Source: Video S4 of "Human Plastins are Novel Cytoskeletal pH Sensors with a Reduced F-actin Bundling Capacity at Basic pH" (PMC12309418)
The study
The authors use purified proteins and cultured cells to ask whether pH affects how human plastins 2 and 3, proteins that cross-link actin filaments into bundles, act on actin.

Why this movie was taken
It is the pH 7.0 member of a pair of movies at two pH values (the other is pH 8.0). No cells are present. Purified rabbit skeletal muscle actin (1.5 µM, unlabelled) polymerises in a flow chamber with 50 nM human plastin 3 and 0.5 µM TRITC-phalloidin, which binds filaments and makes them visible (magenta). Imaging is by TIRF microscopy, started about 2 min after mixing. Bundles are told from single filaments by brighter fluorescence; fast-growing (barbed) ends look dimmer because phalloidin binds new actin slowly. Four fields are shown side by side as representative examples. Paired coloured arrows, added by the authors, mark the ends of individual bundles, one colour per bundle. The printed clock runs from 0 to 360 s over 25 frames (about 15 s apart if evenly spaced). Scale bar 4 µm.

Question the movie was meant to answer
How do actin filaments and any bundles behave over time with plastin 3 at pH 7.0?

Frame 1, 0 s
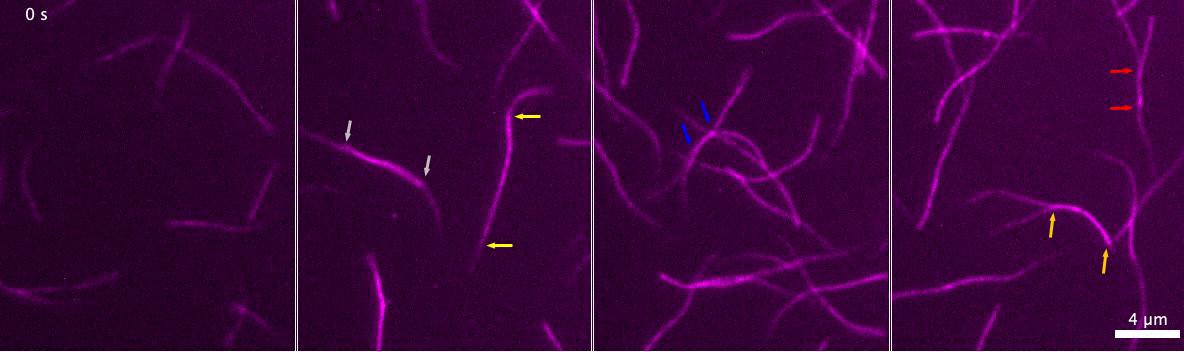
Actin monomers are assembling into polar filaments that elongate mainly at their barbed ends, while plastin 3 can join neighbouring filaments into bundles. Each plastin molecule carries two actin-binding domains, so one molecule can bridge two filaments. A bundle needs filaments to meet, align and stay close enough for many weak bridges to form, and at 50 nM plastin against 1.5 µM actin those bridges are probably sparse. The experiment asks whether, at pH 7.0, plastin holds filaments together as they grow and whether bundles lengthen, recruit filaments or come apart.

About two minutes after mixing, nucleation and elongation are well under way: filaments already span several micrometres, as expected for this actin concentration. Most are uniformly dim, so probably single, and the first field has no marked bundle. Bundling has nevertheless begun, because the arrow pairs in the other three fields bracket brighter stretches about 2–8 µm long. Several of these stretches continue into dimmer tails or fork into separate strands, which suggests that the filaments are joined along only part of their length. Some faint tips may instead be young barbed ends still short of phalloidin. Other bright spots could be simple crossings, and a single frame cannot separate the two.

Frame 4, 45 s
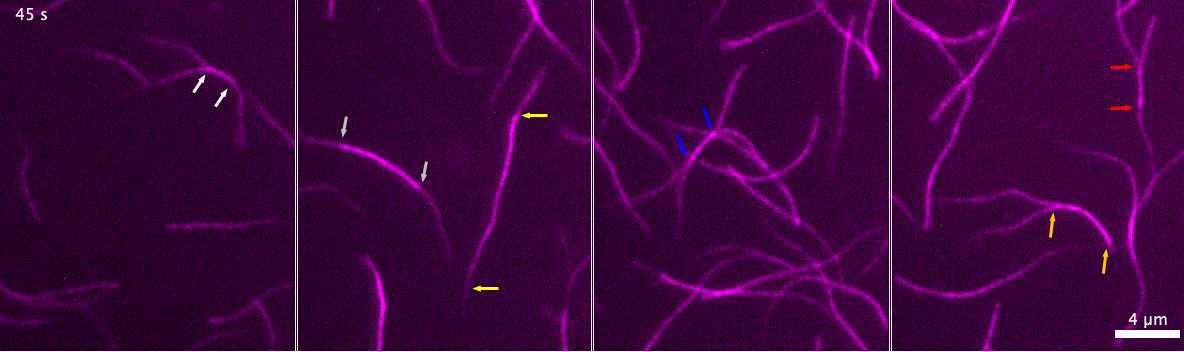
Actin filaments are still elongating and plastin 3 is starting new contacts, but most bundles change only a little. In the first field, mobile filaments repeatedly cross and, by 45 s, lie side by side along roughly 1–1.5 µm, where the authors now mark a bundle. Thermal bending probably brought them together and a few plastin bridges then held them, though a brief overlap is not yet ruled out.

The longest bundle, in the second field, extends at its lower end from about 8 to 11 µm. More than half of that gain comes in the first 15 s, faster than barbed-end growth at this actin concentration should allow. Zippering of a filament already there, or phalloidin catching up on the dim tail, probably contributes.

The bundle in the third field lengthens at 30 s and then shortens, suggesting reversible zippering. In the fourth field, the forked strands stay splayed beside a nearly constant bundle, so a stable join does not necessarily zip further.

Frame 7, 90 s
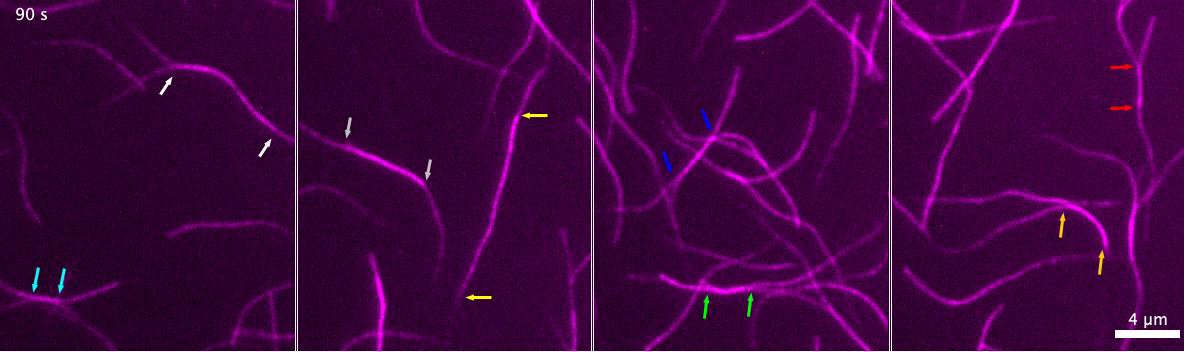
At pH 7.0, plastin 3 is now recruiting whole filaments as well as holding those already in contact. In the first field, a separate, mobile filament about 4 µm long drifts up beside the 1.5 µm contact by 45 s. By 60 s it no longer lies free, and the marked bundle spans about 6 µm, then about 7 µm by 90 s. Barbed-end growth should add well under 1 µm in 15 s. The bundle has two doubly bright stretches separated by a short dip, so the newcomer probably landed on the same long filament just beyond the first partner, and successive plastin bridges locked it there. This argues against the brief overlap I left open earlier.

Other joins remain reversible: the bundle at the crossing in the third field lengthens, retreats, then reaches about 3.5 µm. New bundles are marked from 75 s in the first and third fields; the latter shortens by 90 s. In the fourth field, a third filament lies at the fork from 60 s, along the upper strand with its dim tip projecting beyond, while the marked bundle peels back slightly, from about 4.3 to 3.6 µm. The longest bundle fluctuates between about 11 and 12 µm.

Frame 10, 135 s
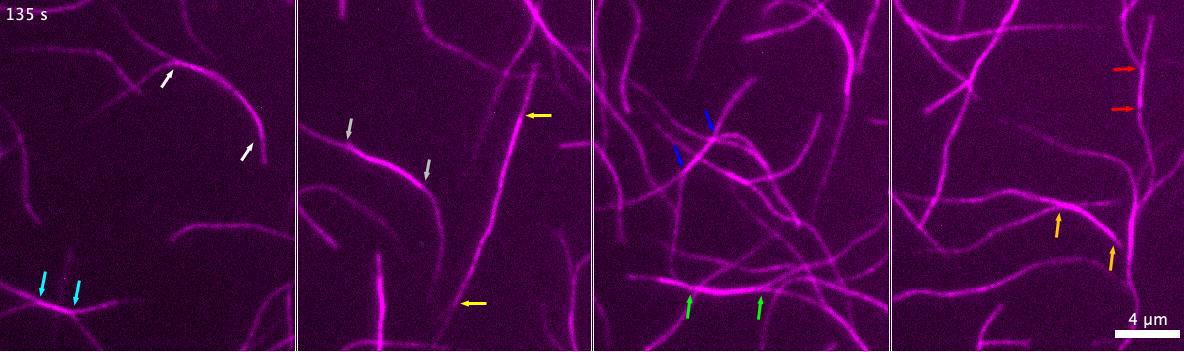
At this stage, plastin 3 keeps most joins in place and a few still zip and peel. In the third field, the lower bundle nearly doubles, from about 2.7 to 5 µm within 15 s, holds, then slips back to roughly 4.4 µm. That gain is too fast for barbed-end growth, so strands already present probably zippered, and the loss suggests a few end bridges released. The bundle at the crossing above it retreats to just under 3 µm.

Higher in that field, an unmarked filament whose tip was splayed at 105 s lies along its neighbour by 120 s and remains there. The abrupt step in brightness probably marks where one filament ends. Beyond it, the neighbour's dim, tapering tip extends by about 2 µm over 45 s, consistent with a growing barbed end.

In the second field, the longest bundle has crept to about 12.4 µm, an average of 0.03 µm per second since the start, near the pace of barbed-end growth, so here two growing filaments may be held together as they elongate. The shorter bundle there stays fixed at about 5.6 µm with a dim tail continuing past each end. That fits an antiparallel pair whose pointed ends mark the bundle's limits, and the authors' Video S2, which shows this same field, labels the pair antiparallel. The first field's long bundle bends sharply yet stays about 7 µm long, so its strands move together.

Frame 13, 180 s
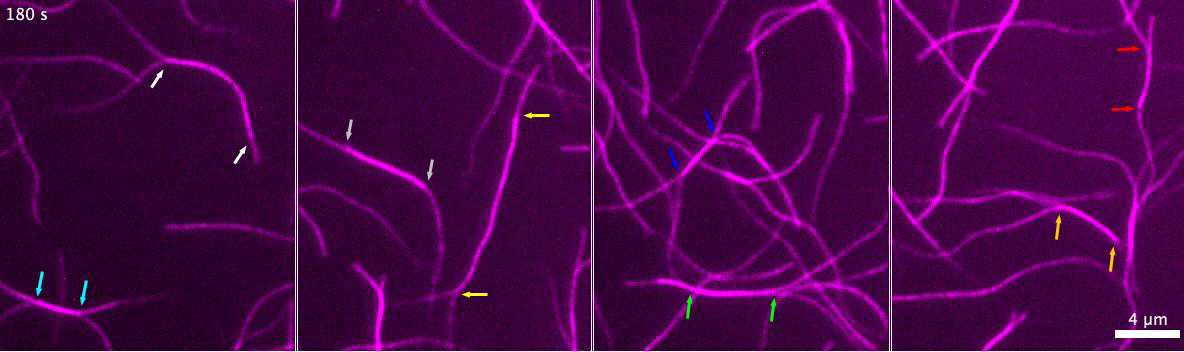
Plastin 3 continues to hold the existing joins, and the largest length changes come from zippering and peeling at bundle ends. In the fourth field, the upper bundle zips toward its upper fork, from about 2.5 to 3.7 µm by 150 s, and then holds. The third field's lower bundle slips back to about 4 µm, then reaches about 5 µm in the last 15 s. Both gains are too fast for barbed-end growth, whereas the first field's lower bundle creeps only from about 2.3 to 2.8 µm.

The second field's longest bundle stops lengthening near 12 µm because its growing end opens into a fork by 150 s. Both strands beyond the fork are dim, and the one splaying toward the bright rod lengthens by 180 s. Two young tips at the same end suggest that this pair is parallel, with both barbed ends leaving the bundle here; while they point apart, growth adds free strand instead of bundle.

Release is also visible: the unmarked bright rod in that field opens into a fork at its upper end by 165 s and splays further by 180 s, so its inner bridges hold while the end ones probably let go.

In the third field's unmarked join, the brightness step hardly moves while the dim tip beyond brightens as phalloidin catches up. That stationary, blunt end may be pointed, which would make the pair antiparallel.

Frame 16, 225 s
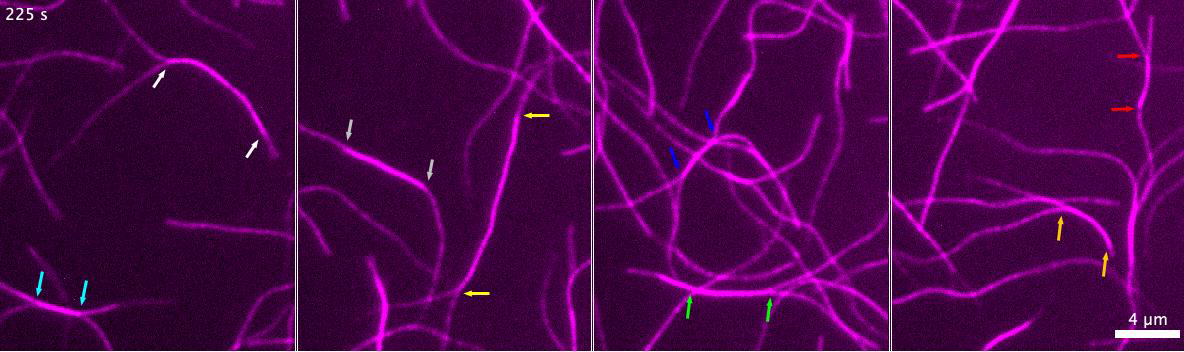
Plastin 3 lets individual filament ends go while keeping the rest of the bundle joined, so the system is close to a balance of peeling and re-zippering. In the third field's unmarked join, the short filament stays alongside its neighbour until 210 s, then its free end splays over about 1.5 µm by 225 s. The fork starts above the brightness step, confirming that the step was a filament end. That end has barely grown, which still favours a pointed end, though the pair's polarity remains unproven.

Other releases reverse: the first field's long bundle shortens at its upper fork by 195 s and recovers by 210 s, and the third field's lower bundle slips to about 4.6 µm and regains about 5 µm. The second field's splayed rod also recloses. In the fourth field, the rear end of the third filament at the fork lifts off by 195 s, so it stays joined only along its middle.

A new join also forms. Higher in the third field, the ends of two filaments pointing toward each other come side by side, overlap with tips still splayed at 210 s, and by 225 s lie together over about 2.5 µm at roughly twice the brightness, as plastin bridging should produce. The second field's longest bundle stays near 12 µm.

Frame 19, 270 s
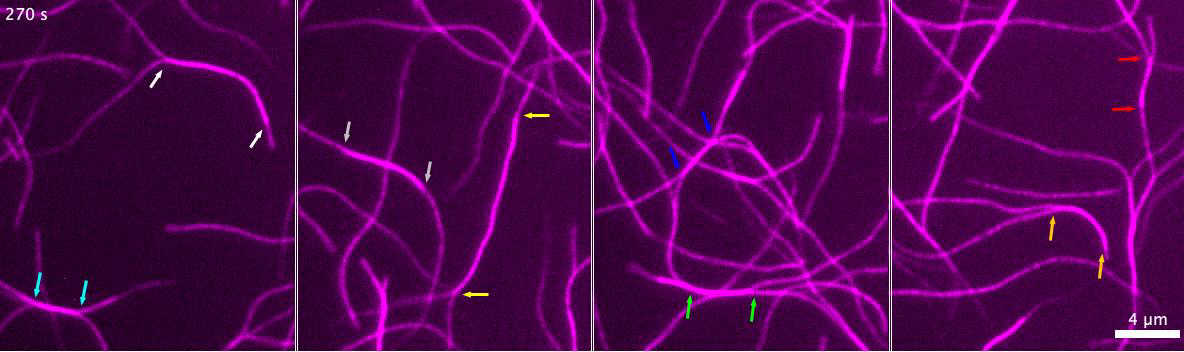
Plastin 3 still keeps the marked bundles together, but other contacts are gained and lost whole. In the fourth field, the third filament, about 9 µm long and lying at the lower bundle's fork since 60 s, comes completely away by 270 s. A join that lasted more than three minutes can therefore still release, probably once few bridges remained along its shrinking overlap. The bundle bends but stays joined.

In the third field, the strand hanging from the crossing bundle reaches the lower bundle, and by 255 s it curves into alignment with it and stays, so a growing filament has probably been recruited side-on. The new tip-to-tip join above also holds at about 2.4 µm, and the splayed short filament lies back along its neighbour by 240 s. The lower bundle's marked length slips, recovers to about 5 µm, then retreats to about 4 µm.

Contact alone does not make a bundle. A filament over 15 µm long appears across the second field by 255 s, far too fast for growth, so it probably settled into the thin illuminated layer. It crosses the antiparallel bundle steeply without zippering by 270 s. The unmarked rod's end forks by 240 s, closes by 255 s and forks again by 270 s. The longest bundle remains near 12 µm while the splayed strand at its fork keeps lengthening.

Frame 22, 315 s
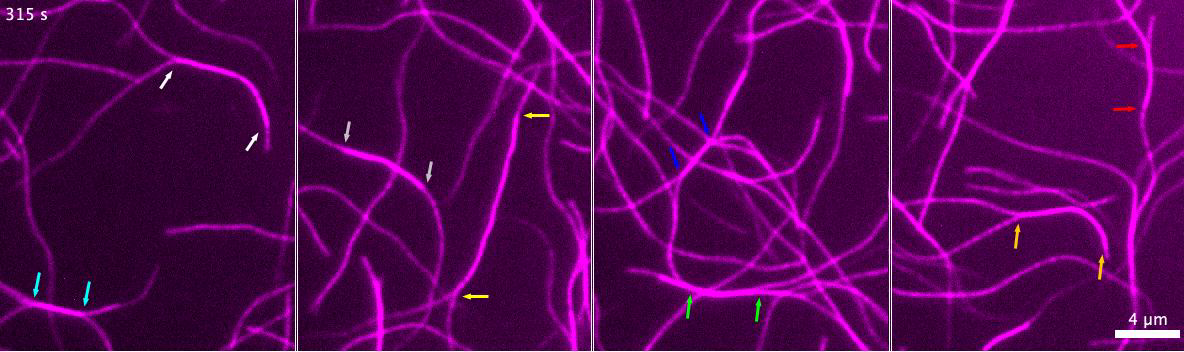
Plastin 3 can still extend an old join late in assembly. In the fourth field, the lower bundle zips back along its fork, from about 4 to 6 µm between 270 and 285 s, and keeps the gain through 315 s. Barbed-end growth could not add that much, and both strands were already there, so thermal motion probably brought them into line for new bridges to lock. The zip comes just after the third filament left this fork, so that filament may have held the upper strand away or blocked its side; the order of events is clear, the cause a guess.

Elsewhere turnover continues without a trend. The fourth field's upper bundle alternates between about 3 and 4 µm, the first field's long bundle peels slightly at its upper fork, and the longest bundle stays near 12 µm. The third field's tip-to-tip join keeps a length of about 2.5 µm, so neither overlapping end is growing visibly; two pointed ends, and hence an antiparallel pair, would explain that. The second field's steep crossing still has not zippered.

Along the first field's edge, two filaments separated by a gap look continuous by 300 s and remain so, perhaps through end-to-end annealing, a short overlap, or a segment settling into the illuminated layer.

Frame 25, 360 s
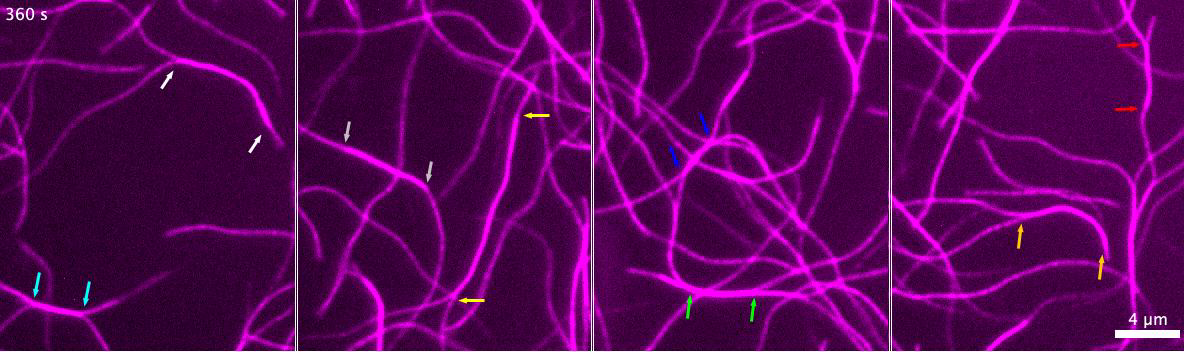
Plastin 3 ends the recording much as it has worked for minutes: the core of each bundle holds, while the forks still zip and peel. The third field's lower bundle zips from about 4.3 to 5.5 µm by 330 s, then falls back to about 4 µm by 345 s, so the new end bridges probably released. Higher there, the short filament's end splays again at 330 s and recloses by 345 s, while the tip-to-tip join formed by 225 s still spans about 2.6 µm. The second field's unmarked rod forks and recloses. The fourth field's lower bundle keeps its late gain above 6 µm, its upper one holds near 4 µm, and the longest bundle stays near 12 µm.

Between the fourth field's bundles, the filament that left the lower fork by 270 s lies along another filament over about 2 µm by 360 s, perhaps a new join with a new partner.

The gap along the first field's edge reopens, which argues against the end-to-end annealing I suggested earlier.

At pH 7.0, then, these bundles persist; some lengthen by recruiting filaments or in bursts of zippering, and some stay fixed. Whether pH 8.0 differs needs the companion movie.

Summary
Actin monomers assemble into polar filaments, and plastin 3, with two actin-binding domains, can bridge neighbours. Filaments lengthen and crowd the fields over 360 s, yet many stay dim and probably single. Bundles were already marked at 0 s in three fields. In the first field, two filaments joined over about 1.5 µm by 45 s, then a separate 4 µm filament landed on the same partner by 60 s, giving a bundle about 7 µm long that largely stayed. The second field's longest bundle grew from about 8 to 12.5 µm by 120 s, on average near barbed-end pace, then stopped when its growing end forked; its shorter neighbour stayed near 5.6 µm throughout. From 90 s, bundle cores mostly persisted while forks opened and closed: the third field's lower bundle fluctuated between roughly 4 and 5.5 µm from 105 s. There, two filament ends met and stayed joined over about 2.5 µm from 225 s. In the fourth field, a third filament came away from the lower fork by 270 s, and the marked bundle then zipped from about 4 to 6 µm and kept the gain. Plastin itself is unlabelled, so bridge turnover is inferred.

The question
At pH 7.0 with plastin 3, filaments keep elongating and some join into bundles that persist for minutes. These bundles lengthen by growth, by recruiting filaments and by bursts of zippering, and their ends peel and re-zip. None of the marked bundles came fully apart, although one unmarked filament left after more than three minutes and many filaments crossed without joining. The movie answers the question clearly for the marked bundles, but only partly for the whole population: the fields and bundles were chosen by the authors, brightness cannot always separate joins from crossings, and no plastin-free control is shown. It cannot show a pH effect without the pH 8.0 movie.

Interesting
First, the fourth field's fork stayed open for minutes and zipped at 270–285 s, just after a third filament left it. A bound filament may block zippering of its neighbours. The order is clear, the cause a guess from one case; scoring zips before and after such releases, with labelled plastin, would test it.

Second, the second field's long filament met a marked bundle steeply by 255 s, and no zippering was seen by 315 s. Plastin may need a shallow approach angle, or the filaments may lie at different heights. Confidence is low from one case; scoring joining against crossing angle, with height-resolved imaging, would help.

Third, polarity may decide whether a bundle can lengthen. The fixed 5.6 µm bundle in the second field is labelled antiparallel in the authors' Video S2 of the same field, whereas the longest bundle, which lengthened, has two dim growing strands at one end and is probably parallel. Cryo-electron microscopy shows that plastin 3 (T-plastin) bridges filaments in both orientations with nearly equal frequency (PMC9478642). The length rule rests on two bundles; two-colour barbed-end labelling across many would test it.

